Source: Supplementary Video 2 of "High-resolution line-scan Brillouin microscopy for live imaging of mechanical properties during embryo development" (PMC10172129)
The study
The authors build a line-scanning Brillouin microscope, which reads mechanical properties from the frequency shift of laser light scattered in the sample, without contact or labels. It is combined with light-sheet fluorescence imaging (SPIM) and tested on living fly, ascidian and mouse embryos.

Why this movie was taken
It follows a living Drosophila embryo during posterior midgut invagination, a tissue-folding event lasting minutes. No treatment is described beyond mounting for imaging, at 22 °C. Top panel: SPIM fluorescence of Gap43-mCherry, which labels cell membranes (greyscale). Bottom panel: Brillouin shift (BS) map of the same embryo, colour scale 4.98 GHz (black/purple) to 5.25 GHz (pale yellow); the shift is related to elastic properties. Both are median projections of two slices. Each volume took about 2 min. The printed clock is in minutes, from -4.1 to 26.9; 0 is the start of apical constriction. Scale bar 30 µm. Embryo orientation is not labelled in the frames.

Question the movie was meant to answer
Does the Brillouin shift change in space or time while this tissue folds, and how does any change relate to the cell shapes seen in fluorescence?

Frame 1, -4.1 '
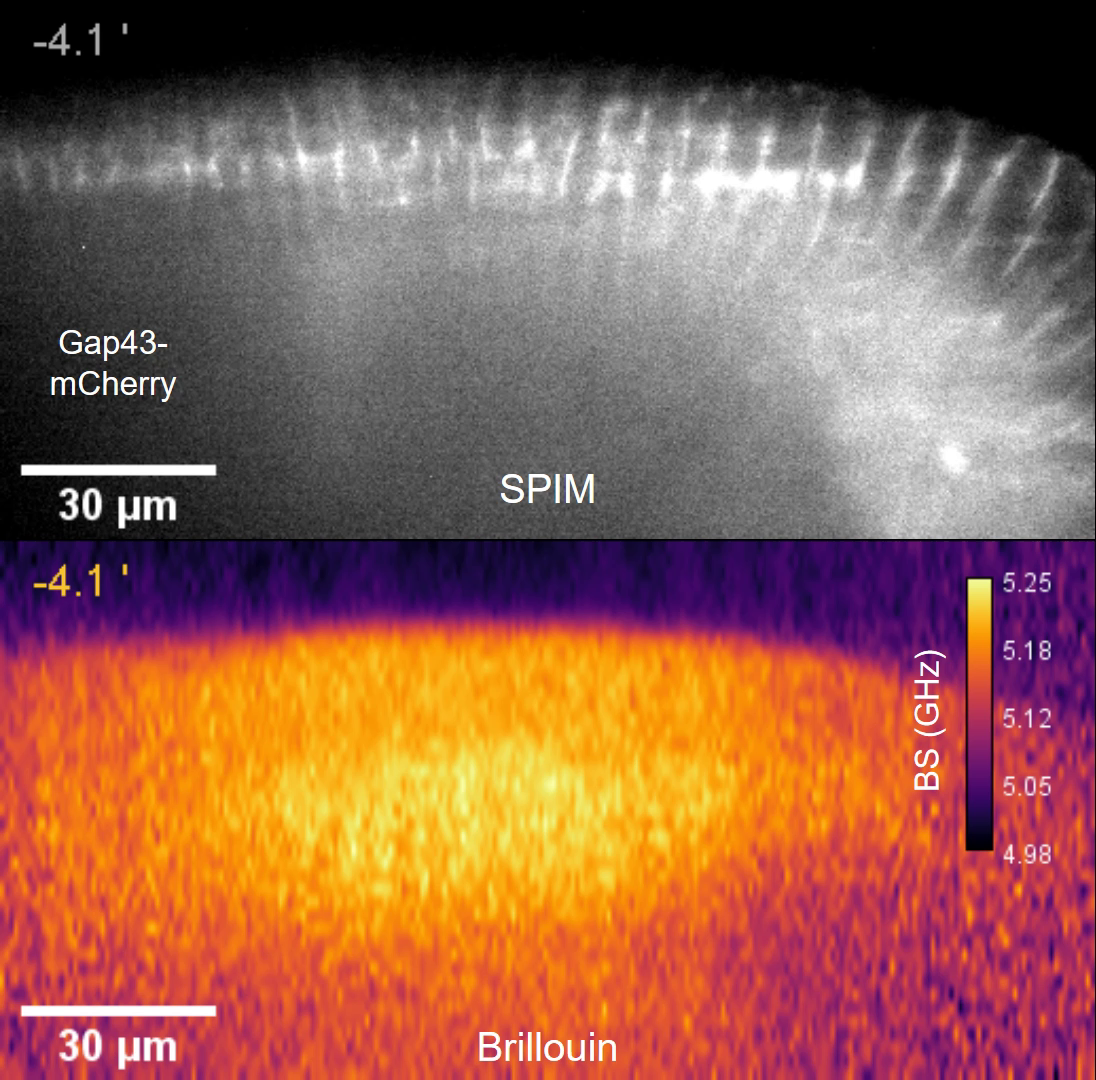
The system is the single-layered epithelium of a fly embryo about to gastrulate, wrapped around a central yolk. From other work, posterior midgut cells receive Fog, which acts through Rho1 to activate apical myosin II, and without Fog this fold does not form (PMC7054018). Their outer faces then shrink and the sheet buckles inward, carrying the germline pole cells with it. The experiment asks whether this folding comes with mechanical change. Brillouin shift reflects high-frequency longitudinal stiffness, but also density and water content, so it is not a direct readout of myosin tension.

Four minutes before constriction, the sheet is still unfolded. Gap43-mCherry outlines upright lateral membranes beneath a smooth, convex surface, with no furrow. Cells fan out around the curved end, probably the posterior pole. Their membranes can be followed about 25 µm inward, so the cells are already tall. The bright line partway along them, some 10–12 µm down, is therefore probably membrane caught edge-on rather than the basal ends.

The epithelium has an intermediate shift, well above the surrounding fluid, and no group of cells yet stands out. It grades smoothly from about 5.20 GHz midway along the sheet to 5.15 GHz where the embryo curves away at either end, so position alone affects the value. The highest shift, about 5.23 GHz, lies 20–35 µm below the surface, around the basal ends of the cells and the adjacent yolk. Lipid droplets collect basally at this stage in other fly cells (PMC12259986), so lipid- and protein-rich material could contribute. Lower, noisier values deeper and toward the curved end may partly reflect signal loss, so I would not read them as softer tissue.

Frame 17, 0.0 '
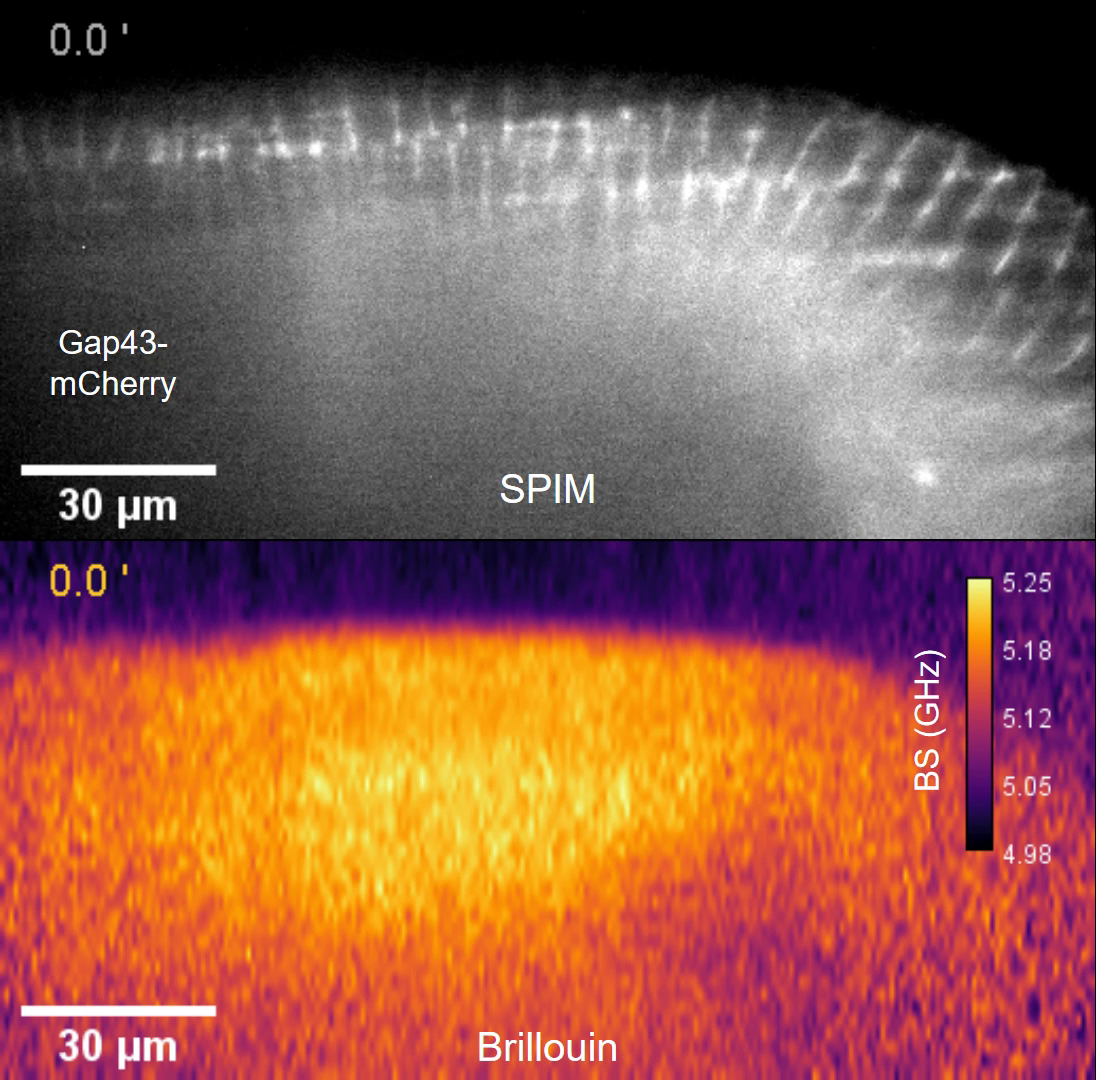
The posterior end of the sheet is changing shape as constriction begins, but it has not yet folded. The epithelium's rounded shoulder flattens and its outer surface drops inward by several micrometres, while the sheet farther from the pole holds its level, so whole-embryo drift is unlikely. Lateral membranes near the pole now slant more, with their outer ends leaning toward it. This fits cells being drawn toward a contracting patch, probably by apical actomyosin beyond the clear view; narrowed apices are not resolved here. A bright yolk inclusion moves about 5 µm inward, suggesting that the yolk is displaced too.

The epithelium's Brillouin shift stays at its earlier intermediate level, so early shape change comes without an obvious mechanical change at this resolution. The high-shift region beneath it retreats from the posterior side, where the inner material falls from about 5.20 to 5.18 GHz. This is probably material being redistributed rather than stiffened or softened.

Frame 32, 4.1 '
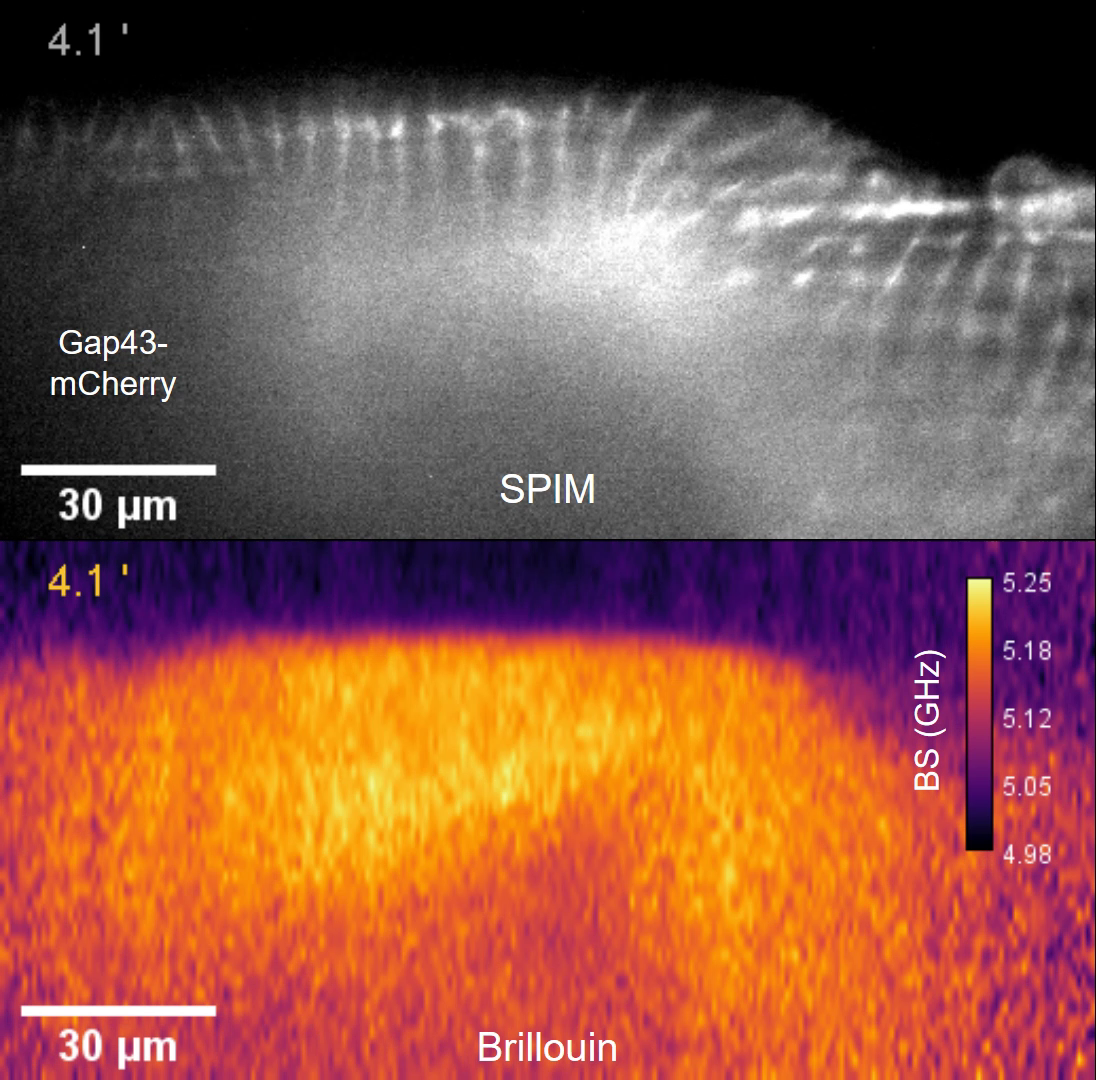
Posterior cells have moved from flattening to true folding. Their outer surface, still convex at time 0, is now a concave trough about 7–8 µm lower, and a smooth shoulder bounds it on the side away from the pole. The dip was already present by 2.1 minutes and has since deepened. Shoulder cells are strongly sheared, with some lateral membranes almost parallel to the surface, while cells under the trough stand more upright. Probably apical myosin contracts the trough and drags its neighbours. The intense Gap43-mCherry line near its floor would fit crowded apical membrane, or a membrane seen edge-on. A rounded cell, probably a pole cell, has moved about 10 µm farther into view, consistent with the primordium carrying it along.

The Brillouin shift now changes locally, and in step with the fold. Deep in the posterior tissue it rises from about 5.13 GHz at time 0 to 5.15 when the dip first shows at 2.1 minutes, and to 5.17 now. This raised band runs inward through the shoulder and inner parts of the folding cells, separated by a lower-shift wedge from the shrinking inner maximum. Stiffening or denser cytoplasm could cause this, but so could tissue replacing yolk there. The trough's noisy values remain uninterpretable.

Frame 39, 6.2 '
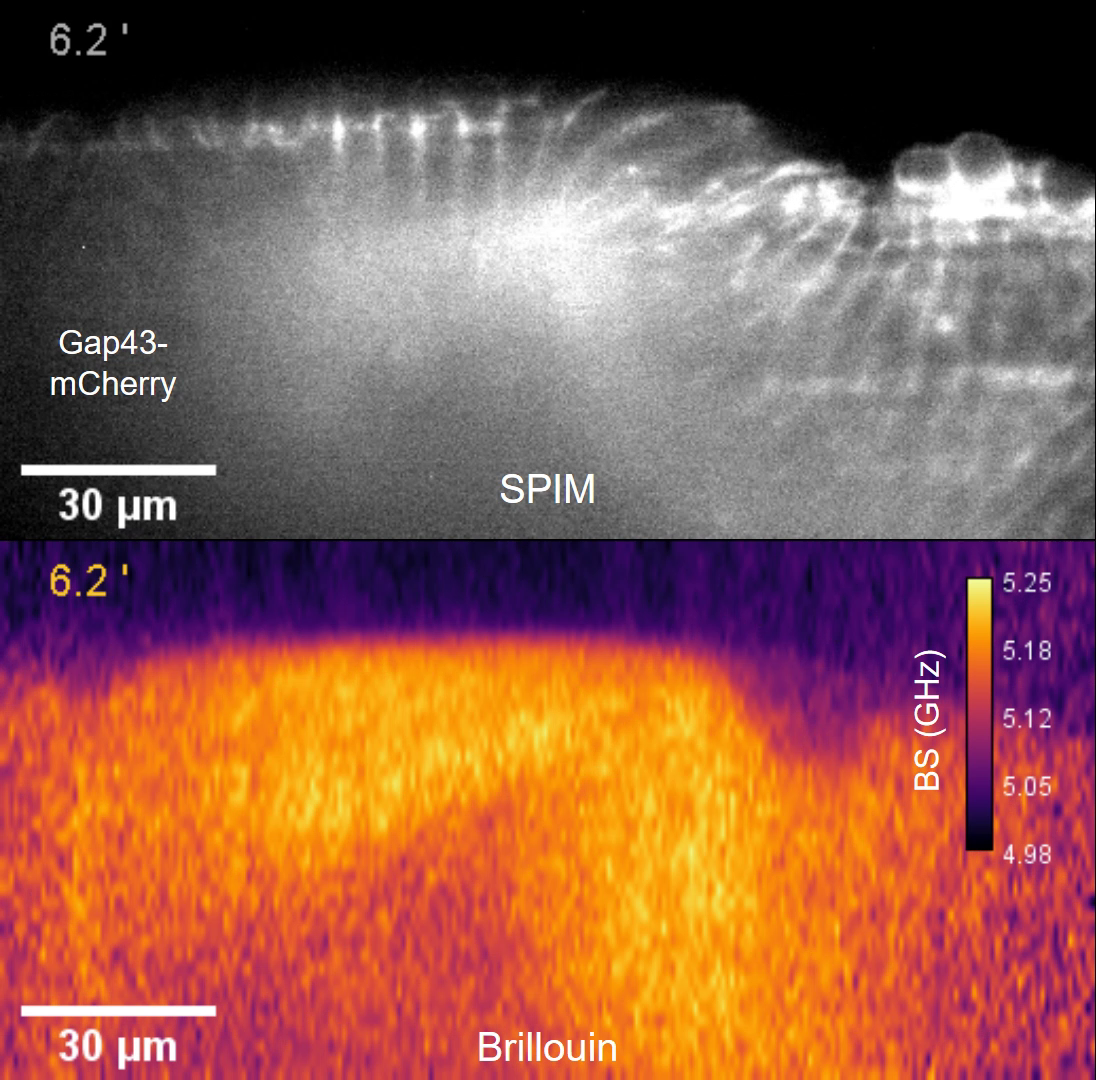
The invaginating primordium is now advancing along the sheet, away from the pole, more than it is deepening. The broad trough has become a sharper cleft between the shoulder and a cluster of rounded, probable pole cells. Cleft and shoulder have shifted roughly 14 and 8 µm away from the pole, while the cleft is hardly deeper. In other studies, neighbouring cells are recruited into this fold as it travels forward, helped by germband extension; either could contribute here. Cells beside the cleft bend toward it, and dense Gap43-mCherry beneath the pole cells fits crowded apices, though overlapping membranes would look similar. A deeper membrane line may mark their basal ends.

The raised Brillouin band has broadened and intensified to about 5.2 GHz, now rivalling the yolk-side maximum, so it is not flicker. It overlaps the sheared shoulder cells but continues deeper, where no cell outlines are resolved. Tissue stiffening, compaction or displaced dense yolk therefore remain possible. The low-shift notch is probably fluid within the cleft.

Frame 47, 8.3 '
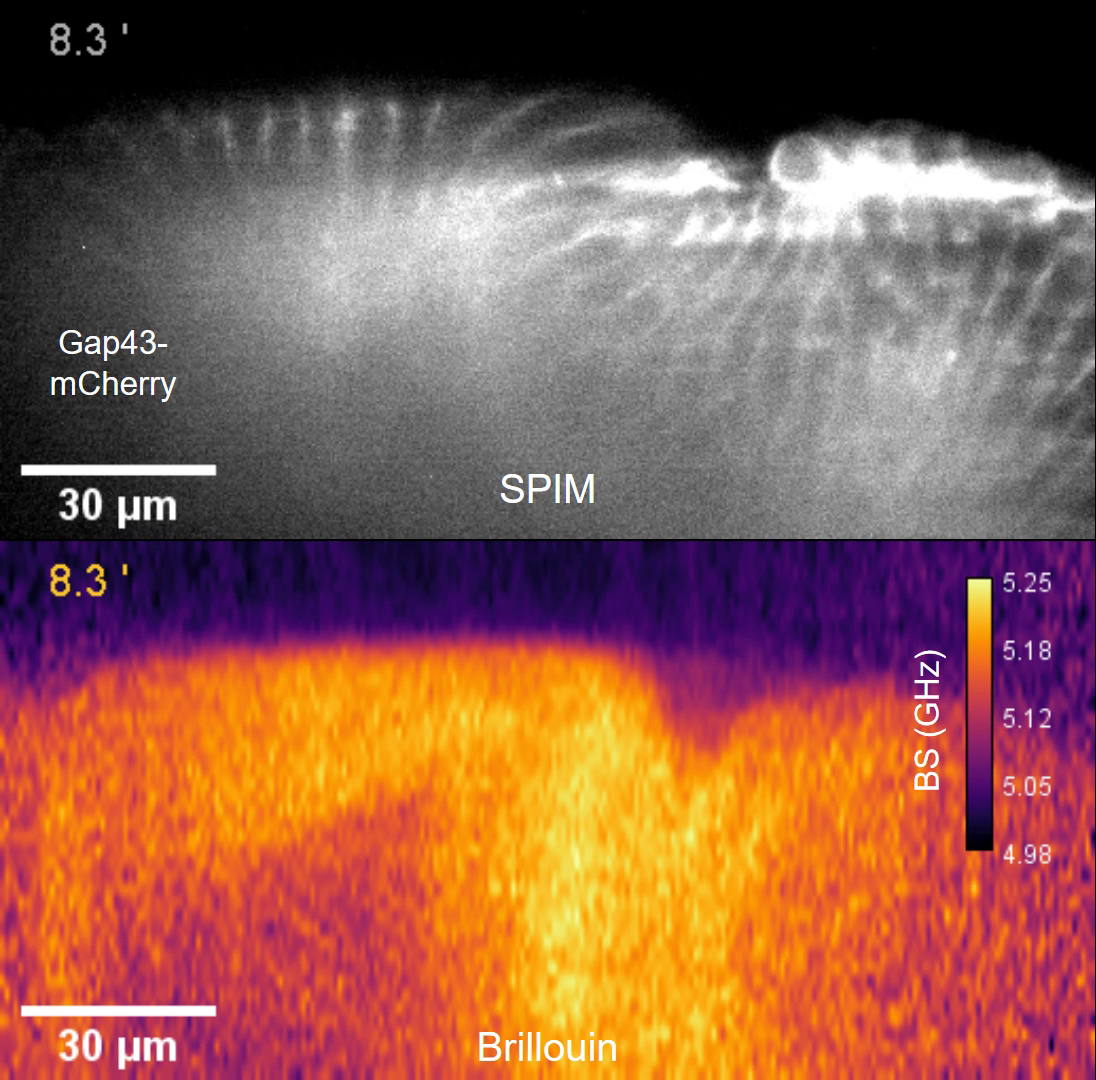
The invaginating primordium is still travelling away from the pole, and slightly faster. The cleft and the leading probable pole cell advance about 18 µm in roughly 2 minutes, against 14 µm before, while the open part of the cleft becomes shallower, from about 14 to 9 µm, as rounded cells rise into it. The shoulder moves about 13 µm, so the tissue between it and the cleft is being squeezed. The upright cells ahead also seem displaced, suggesting that germband extension or pushing by the fold contributes. Intense Gap43-mCherry now reaches beneath the shoulder, probably because crowded apical surface is tucking under the strongly tilted cells. Under the pole cells, lateral membranes fan inward from closely spaced bright points, consistent with constricted apices.

The raised Brillouin band travels with the cleft and strengthens to about 5.22 GHz, now exceeding the weakening yolk-side maximum. This co-movement favours a link to the folding tissue, through stiffening or compaction, over a fixed yolk deposit. Yolk pushed ahead could still contribute, as could refraction at the steep shoulder, since the band runs far below resolved cells.

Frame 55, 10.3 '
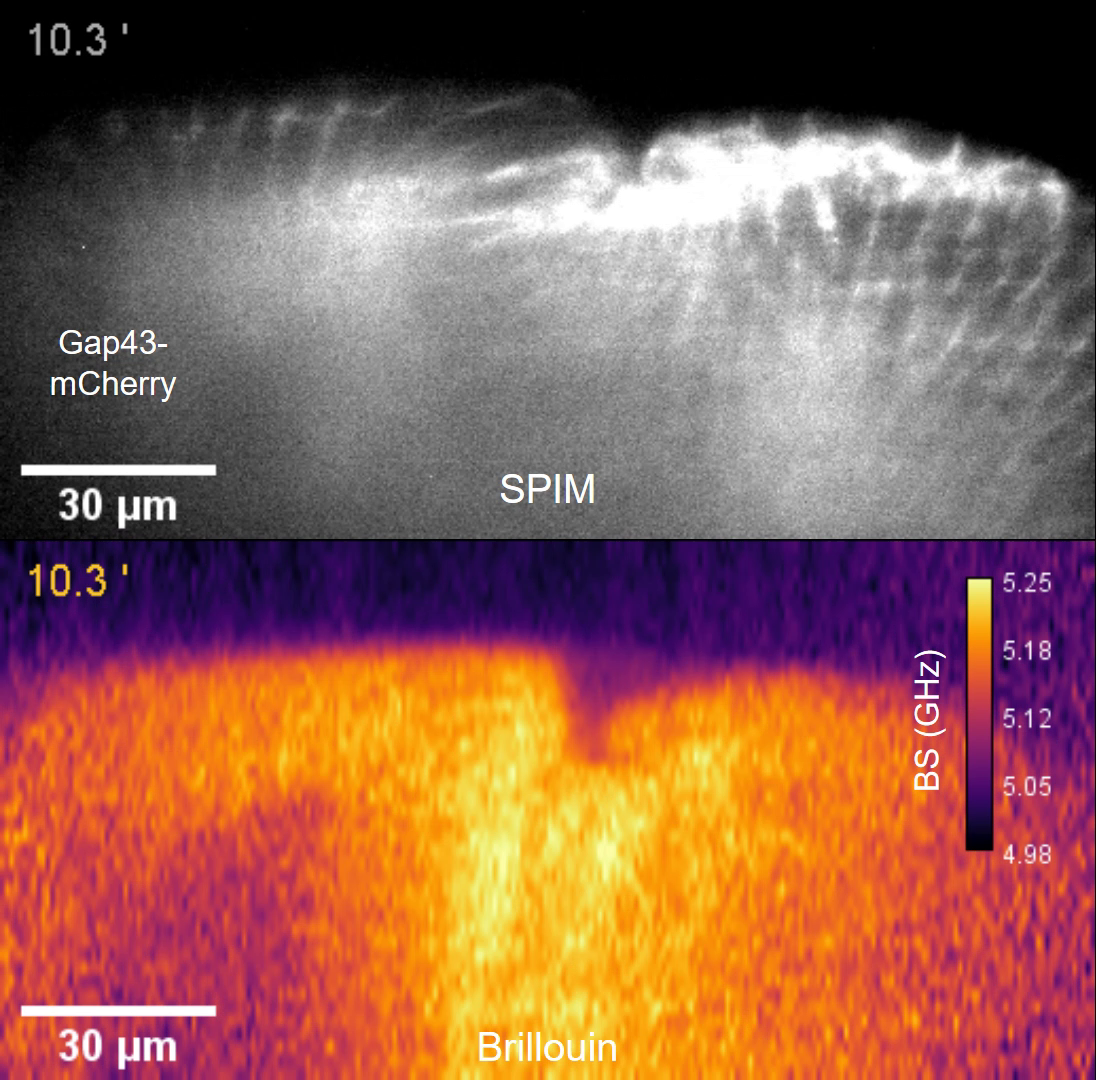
The primordium keeps travelling away from the pole at about the same speed, while the cleft ahead of it narrows. The cleft advances roughly 17–20 µm but the shoulder only about 14 µm, so the opening narrows, and its open part shallows further to about 7 µm. Bright Gap43-mCherry now runs some 20 µm ahead of the cleft beneath the shoulder, which fits apical surface tucking under as the shoulder overrides it; a crowded stack of strongly tilted membranes could look alike. Cells farther ahead, upright before, now lean their outer ends toward the cleft, so shear is spreading into them. The pole cells have packed against the cleft, and columnar cells follow behind them, consistent with germband extension.

The highest Brillouin shift rises to roughly 5.23 GHz or more and now flanks the cleft, including tissue beneath the pole cells. Shoulder refraction alone therefore explains it less well, though compaction remains as plausible as stiffening. The deep low-shift wedge moves ahead too, suggesting displaced yolk.

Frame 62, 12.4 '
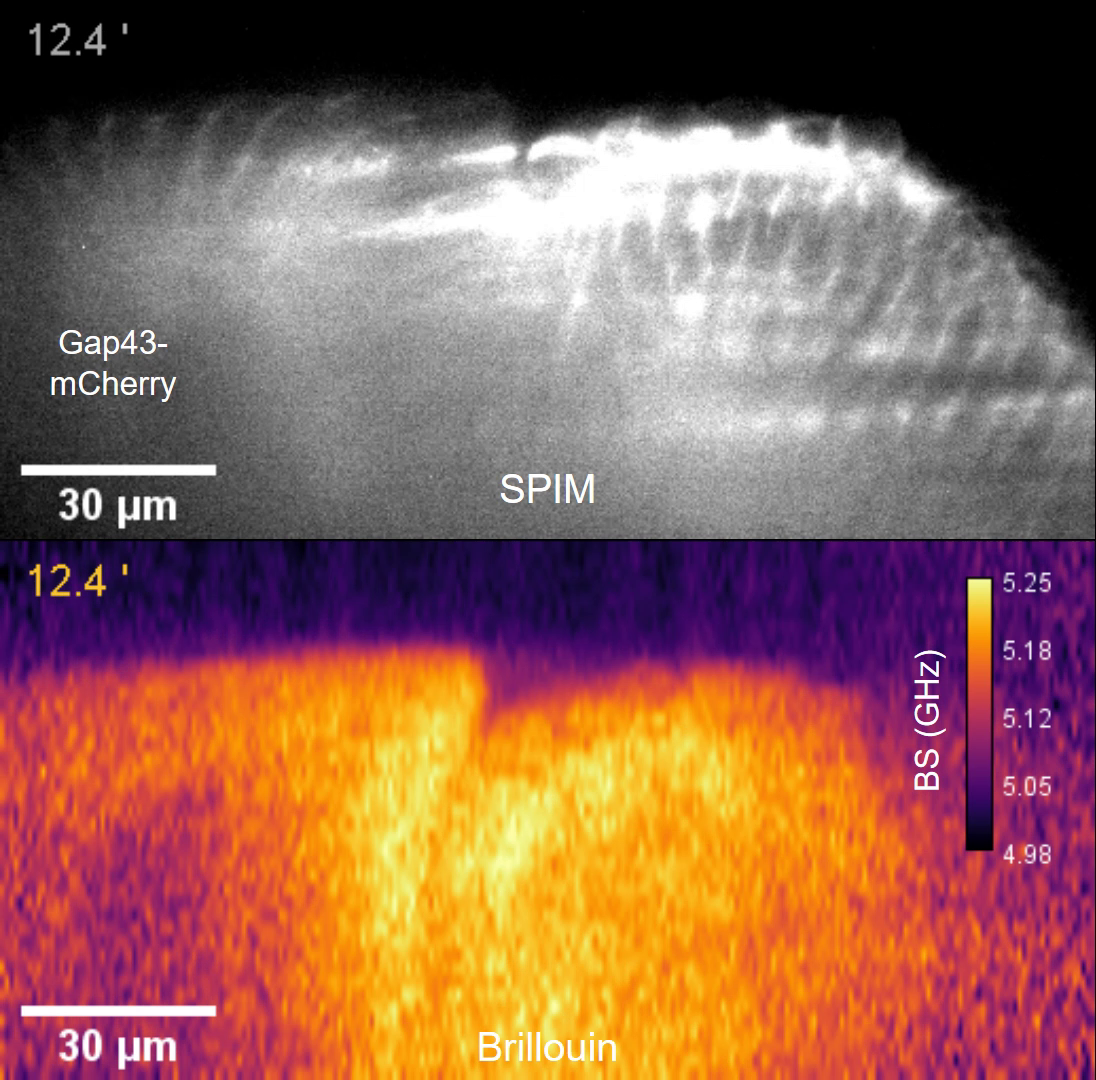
The primordium is still moving away from the pole at about the same speed, pressed close behind the shoulder. The cleft advances about 17 µm and the shoulder about 12 µm, so the gap between them narrows to a few micrometres and its open part looks shallower, at about 5 µm. Intense Gap43-mCherry still reaches about 25 µm ahead, which fits an apical pocket carried forward beneath the overriding shoulder. Cells farther ahead curve their outer ends toward the cleft, so shear keeps spreading.

Upright columnar cells under and behind the pole cells move with them, and a continuous epithelium follows over the sloping pole, supporting germband extension. Rows of bright points deeper in may be basal membranes or an inner cell layer.

The Brillouin maximum holds near 5.23–5.24 GHz but spreads backward, forming an arch beneath lower-shift pole cells. Much of that arch overlaps resolved columnar cells just inward of the dense apical Gap43-mCherry, so displaced yolk cannot easily explain it all. In the fly's ventral furrow, a raised shift likewise lies beneath the apical actomyosin, in cytoplasm filled with long microtubules (PMC12259986). The same could apply here, but neither is labelled, and compaction and stiffening remain inseparable.

